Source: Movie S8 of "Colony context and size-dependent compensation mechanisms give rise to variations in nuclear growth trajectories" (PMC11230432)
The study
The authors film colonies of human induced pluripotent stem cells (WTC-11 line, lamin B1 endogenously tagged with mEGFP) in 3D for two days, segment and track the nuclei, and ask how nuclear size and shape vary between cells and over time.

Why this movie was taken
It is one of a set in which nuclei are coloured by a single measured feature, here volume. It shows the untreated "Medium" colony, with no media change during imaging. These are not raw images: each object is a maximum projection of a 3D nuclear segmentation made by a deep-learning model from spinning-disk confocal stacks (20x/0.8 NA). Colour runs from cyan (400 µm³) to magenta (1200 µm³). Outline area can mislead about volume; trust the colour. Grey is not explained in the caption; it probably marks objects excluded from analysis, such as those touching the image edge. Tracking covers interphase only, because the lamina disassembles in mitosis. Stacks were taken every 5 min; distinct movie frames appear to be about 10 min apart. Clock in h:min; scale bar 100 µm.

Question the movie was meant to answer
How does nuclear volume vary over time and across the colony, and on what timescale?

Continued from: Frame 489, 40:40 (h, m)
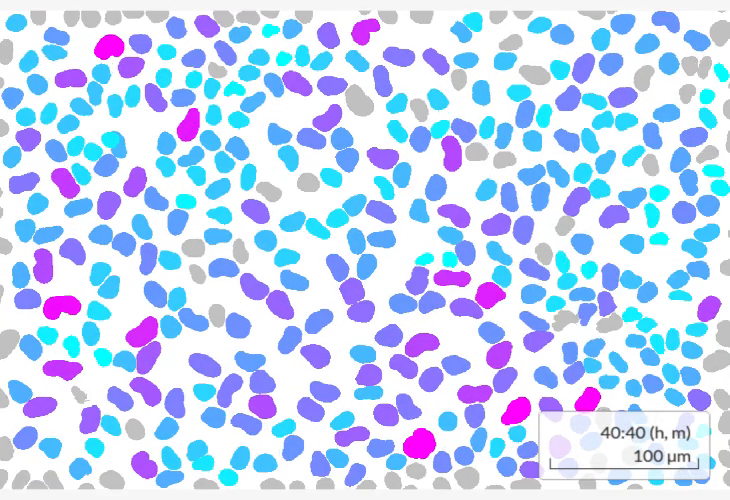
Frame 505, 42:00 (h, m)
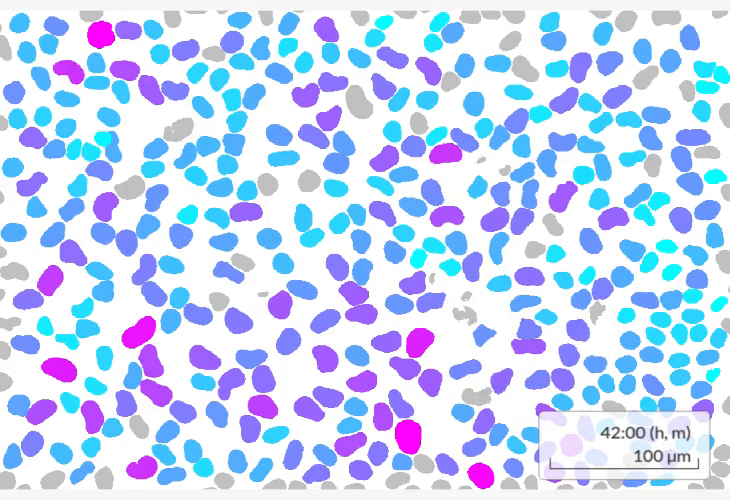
Late-interphase cells in the lower right interior now enter mitosis in quick succession. Of three large neighbours, one is excluded by 41:30 and gone ten minutes later, the next is excluded at 41:45 and reduced to fragments by 41:55, and the third is excluded at 42:00. Just above them, a very large nucleus loses its score at 41:45, the nucleus touching it at 41:55, and a third cell toward the flank at 41:55; all are ragged or gone by 42:00. Six breakdowns within half an hour in one patch suggest shared timing, perhaps from common ancestry, though chance could contribute. No daughters are clear yet.

Other large nuclei break down in the centre, upper left and on the left flank, where a deeply indented one turns ragged at 41:05 and vanishes. The left-flank cell reduced to a sliver at 40:40 has probably divided: a very small scored pair occupies its site by about 41:35. In the right interior, a smooth excluded pair above the centre also becomes fragments by 41:35, again linking long exclusion to later mitosis.

Several large lower-interior nuclei continue interphase growth, at about 40 µm³ per hour. The crowded right-flank nuclei stay small but gain about 25 µm³ per hour, so recent division explains their size better than arrest by crowding.

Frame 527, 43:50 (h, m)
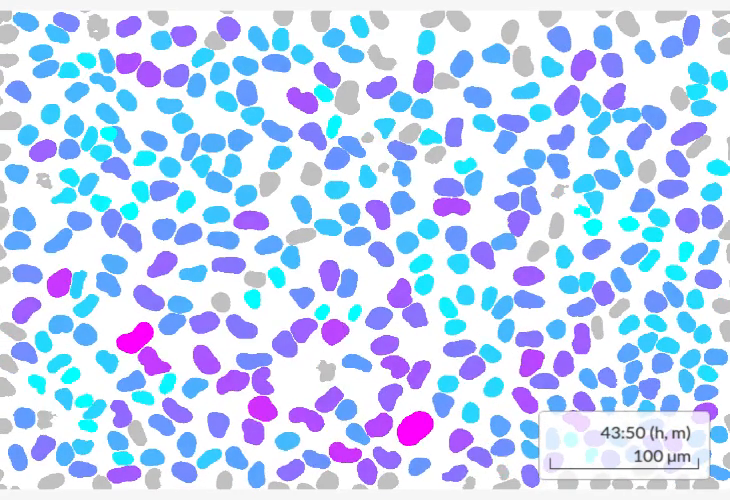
Late-interphase cells continue to divide, and the lower right-interior trio from 42:00 has now probably completed its reset. Its fragmented nuclei are gone by 42:20, very small nuclei appear around the gap by 42:35, and a cluster of small, somewhat enlarged ones stands there by 43:50.

In the right interior, a notched nucleus deepens its indentation by 42:35 and is reduced to a sliver by 42:55. A newborn-sized pair follows, one scored by 43:30 and both by 43:50. A large neighbour runs about 20 minutes behind: it curves, fragments at 43:15 and leaves one tiny scored and one excluded object by 43:50. Neighbours thus share timing only loosely, while lamina breakdown and reassembly keep a similar tempo.

The very large upper-left nucleus becomes perforated only at 43:50, while another giant in the lower interior persists. Many crowded right-flank nuclei have enlarged modestly, so crowding does not hold their volume fixed and recent division better explains their small size.

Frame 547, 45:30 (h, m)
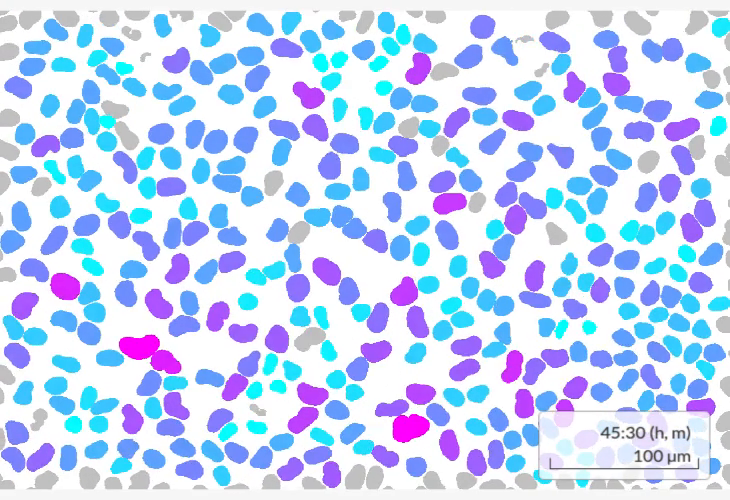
Late-interphase cells in the lower interior, one of the last regions rich in large nuclei, now divide in quick succession. Several enlarged nuclei notch or fragment between 44:25 and 44:55, and very small scored nuclei occupy the gaps by 45:30. The giant nucleus beside them persists, as does the very large one at the lower left, so great volume alone still does not trigger mitosis.

In the upper left, the perforated nucleus is gone and newborn-sized nuclei stand nearby by 44:40. Two adjacent large nuclei then follow in sequence, one lost by 44:55 and the other by 45:30. In the upper centre, a notched nucleus vanishes by 44:40 and a large, long-excluded one by 45:15, as newborn-sized nuclei accumulate around them. A central nucleus curves, turns ragged at 44:55 and disappears, without clear daughters yet.

Two small excluded central objects regain scores by 44:05 and enlarge, again consistent with import into rebuilt envelopes. Most other interphase nuclei change little.

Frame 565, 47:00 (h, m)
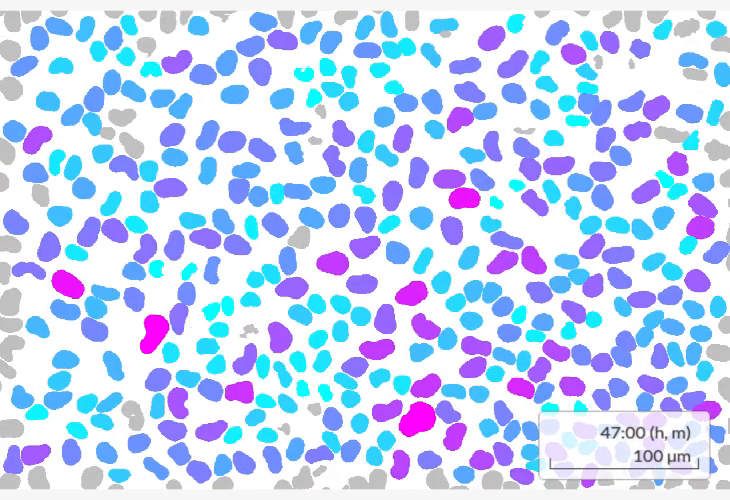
Late-interphase cells of the left interior now enter mitosis as a loose cluster, bringing another nuclear volume reset. One nucleus notches at 46:00, is ragged at 46:15 and leaves a very small pair by 47:00. Its neighbour, ragged at 46:00, is followed by one newborn-sized nucleus at 46:45 and a second by 47:00. At least two more break down from 46:30, still without clear daughters.

The large nucleus touching the left-interior giant is excluded at 45:45 and gone by 46:00, with a small scored nucleus there by 46:45. The giant itself bends, elongates and turns without dividing; the lower-left and lower-interior giants also persist. Deformation at great volume can therefore occur without imminent division.

Across the colony, the rise that followed earlier waves has not returned. Eight hours after the low of 39:00, mean volume is still about 690 µm³ and a tenth of nuclei exceed 900 µm³; at the same delay after the first two waves, the mean had regained about 775–805. Interphase growth has slowed to roughly 20 µm³ per hour, and cells now divide from smaller nuclei, near 950 µm³ rather than 1,050. Nutrient depletion in the unchanged medium or continued flattening could contribute.

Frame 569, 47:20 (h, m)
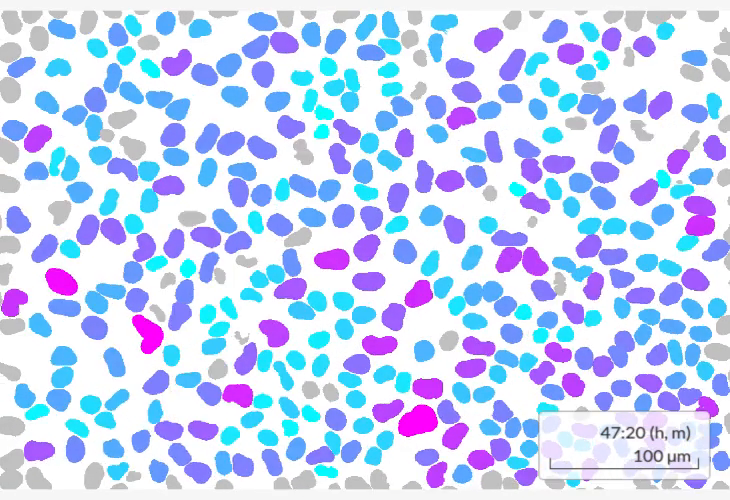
Late-interphase cells are still entering mitosis one by one, and the breakdown step is fast. In the left interior, an indented nucleus stays scored until 47:10, is ragged and excluded at 47:15 and gone by 47:20. A very large nucleus in the right interior is excluded at 47:05 and gone five minutes later, and a central one breaks into fragments and disappears over 15 minutes. This speed fits rapid lamin B1 disassembly, although daughters are not yet clear.

Most other losses of score in these last frames are not mitosis. At 47:10 about twenty intact interior nuclei, large interphase ones and already scored newborns alike, are excluded in a single step where one per frame was usual, and many are scored again within 5–10 minutes. Several small excluded objects in the left interior are such newborns, so they were not reassembling only now. So sudden and scattered a change points to the analysis near the end of the recording, and regaining a score alone does not show completed mitosis.

The left-interior giant bends and extends a lobe but stays intact, like the other two giants, so something is probably deforming it without lamina loss.

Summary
Each stem cell imports protein, expands its envelope and replicates its DNA through interphase, so its nucleus grows; these mechanisms are known from other work. At mitosis, lamin B1 disperses and then reassembles around two small daughter nuclei. At 00:00, about 170 scored nuclei span most of the volume scale. Regional waves follow: many left, upper and lower cells divide by 06:00, the right flank from about 08:00 to 13:00, and the centre from about 14:00. Mean volume falls to about 690 µm³ at 07:00, peaks near 815 at 18:00 and again near 805 at 30:30, with a low at 22:30 between them, as nuclear number rises.

From 27:00, single cells show the sequence: a large nucleus often notches, turns ragged, disappears, and is replaced by two very small nuclei about 45 minutes after it was last scored. These expand from about 410 to 560 µm³ in an hour, then by a few tens of µm³ per hour. After the low at 39:00 the rise does not return: the mean stays near 690 µm³ and nuclei divide from smaller volumes. At 47:10 many intact nuclei lose their scores at once, which reflects the analysis rather than the cells.

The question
The movie answers the timescale clearly and the spatial pattern partly. Nuclear volume follows the cell cycle: nuclei followed from birth to division usually take about 13–16 hours, growing from about 410 to roughly 1,050 µm³, then fall back within about an hour at division (27:20–28:20; 29:15–30:00). Within tracked nuclei, scatter around the hour-long trend is only about 1%, so there is no large minute-scale fluctuation. A slower drift overlies the cycle: interphase growth halves, from about 40–48 µm³ per hour at 14:00–19:00 to about 20 at 42:00–44:00. Falling medium quality or flattening could cause it, but this movie cannot say. Across the colony, large and small neighbours intermingle within shifting patches. Outer nuclei were larger at 18:00, but no centre-to-edge gradient lasts (00:00, 18:00, 27:00, 47:20). Colour saturation, unscored nuclei, unshown lineages and colony growth beyond the field limit exact rates and prevent separating ancestry from crowding.

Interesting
1. Some giant nuclei far outlast the usual cycle. The right-interior one was at the top of the scale from about 19:00 to 33:45; lamin fluorescence of the same colony shows it then divided, slowly. The lower-interior one can be traced from a normal-sized nucleus after a division near 19:00 and is still undivided at 47:20. Slow cell-cycle exit fits these histories better than a large nucleus at birth, though DNA re-replication is possible. I am fairly confident of the persistence, not the cause. DNA staining, chromosome counting and a cell-cycle reporter would test this.

2. Cells within about 40 µm divide within two hours of each other more often than expected if timing is shuffled within half-days, but neighbours dividing within 10–30 minutes are no commoner than chance. Regional timing is therefore real, while striking trios such as 39:30–39:40 may be coincidence. Shared ancestry is likely. Lineage tracking, or mixing cells before plating, would separate it from local signals.

3. Notching often precedes breakdown, yet some nuclei bend or stay indented for an hour or more without dividing (35:40–36:40; left-interior giant, 45:45–47:20). Spindle microtubules could cause the first and neighbour or cytoskeletal forces the second. I am confident of the shapes, not the causes. Imaging tubulin, actin and a mitotic-entry reporter, with acute cytoskeletal inhibition, would test this.

